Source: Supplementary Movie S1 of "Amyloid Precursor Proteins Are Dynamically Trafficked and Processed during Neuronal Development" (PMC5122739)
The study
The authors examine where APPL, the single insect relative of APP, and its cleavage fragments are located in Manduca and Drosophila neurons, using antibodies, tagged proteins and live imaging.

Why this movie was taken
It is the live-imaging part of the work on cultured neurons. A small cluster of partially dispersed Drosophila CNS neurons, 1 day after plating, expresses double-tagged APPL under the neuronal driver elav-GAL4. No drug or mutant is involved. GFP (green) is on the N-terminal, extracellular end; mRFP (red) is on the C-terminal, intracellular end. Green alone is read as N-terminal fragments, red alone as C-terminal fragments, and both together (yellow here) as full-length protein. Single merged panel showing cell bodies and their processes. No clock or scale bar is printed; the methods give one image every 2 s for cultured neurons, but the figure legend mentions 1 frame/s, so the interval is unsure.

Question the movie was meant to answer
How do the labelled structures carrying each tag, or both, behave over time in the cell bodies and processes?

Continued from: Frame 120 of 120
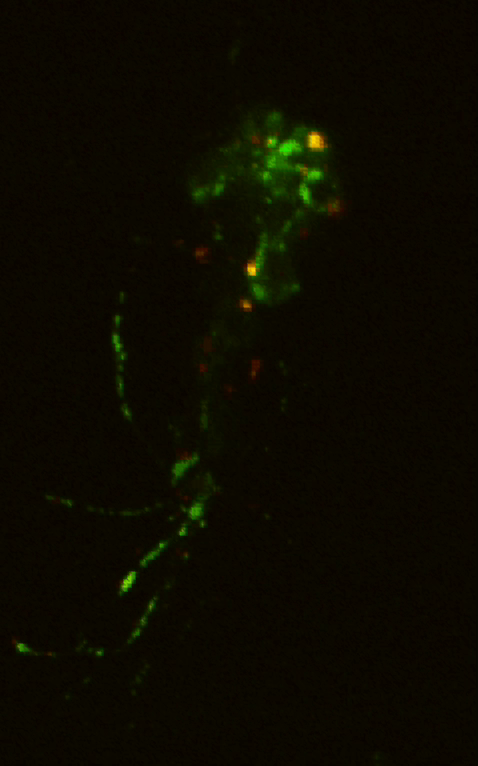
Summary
The neurons kept APPL's two ends largely in different compartments and moved some of them independently. Frames 1–120 span about 2 or 4 minutes, depending on whether the interval was 1 or 2 s. Two large double-tagged compartments in the somata, probably Golgi or endosomes, stayed anchored throughout. N-terminal GFP dominated the somata and beaded neurites, where it bunched, spread and regrouped; the brightest neurite became nearly continuous by frame 12, a gap had opened by frame 39, and its far swelling drew back slightly toward the somata by frame 86.

Puncta carrying only mRFP made one long run and many short ones. The longest went somaward along a faint process at frames 8–22, covering more than one lower-soma length without reversing; another ran outward in the thin neurite at frames 105–112. Beside the tract, a carrier left its neighbour by frame 39, returned by frame 45, ran toward the somata by frame 65 and moved outward again by frame 76. A punctum that had stood still until then moved outward at frames 79–86. Opposing kinesin and dynein would explain this shuttling, although motors were not labelled and young Drosophila axons can have mixed microtubule polarity (PMC4739764). Most contacts ended within a few frames; one, formed at frame 76, lasted about 40 frames before drawing out into two lobes.

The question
The movie answers this partly. Double-tagged structures in the somata mostly stay put, with only small changes in shape (frames 1, 45, 76, 120). mRFP-only puncta move intermittently in both directions, around the tract and in the neurites (frames 8–22, 39–45, 65–76, 105–120). GFP-only label occupies most of the neurites and mainly redistributes locally; in the thin neurite one bead drifts slowly somaward by frame 45 and another outward by frame 101, so no net direction emerges. Both tags sometimes meet, below the lower soma and at a neurite tip.

Separate trafficking of fragments is therefore supported. Cleavage sites, calibrated speeds and true compartment identity are not shown, because scale is missing and quenching, focus and optical overlap can alter apparent tag content.

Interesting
1. Below the lower soma, an mRFP punctum carries weak GFP from the start, and its GFP rises relative to mRFP from about frame 39. Its dimming near frames 30 and 86–101 affects both tags, so that part is probably focus. The rise may mean that an endosome receives N-terminal label or becomes less acidic. I am moderately confident of the rise but not its cause. Rab5, Rab7 and lysosomal markers, with bafilomycin or a pH-insensitive N-terminal tag, would test this.

2. mRFP puncta beside the tract repeatedly meet, elongate and part (frames 15–76). They could be exchanging cargo through brief contacts or tubules, or simply passing. The second carrier probably arrived at about frame 10 rather than budding, because the total mRFP rose and its neighbour did not dim. Confidence in repeated contact is moderate, in exchange low. Photoconverting one punctum and imaging at super-resolution would show whether its label enters the other.

3. A tract site loses most of its GFP by frame 45, briefly regains some near frame 69, loses it by frame 86, regains it by frame 101 and loses it again by frame 116. This could be a stopping point for separate carriers. Confidence is low because focus contributes. Fast volumetric imaging with a microtubule marker, then acute motor inhibition, would test it.

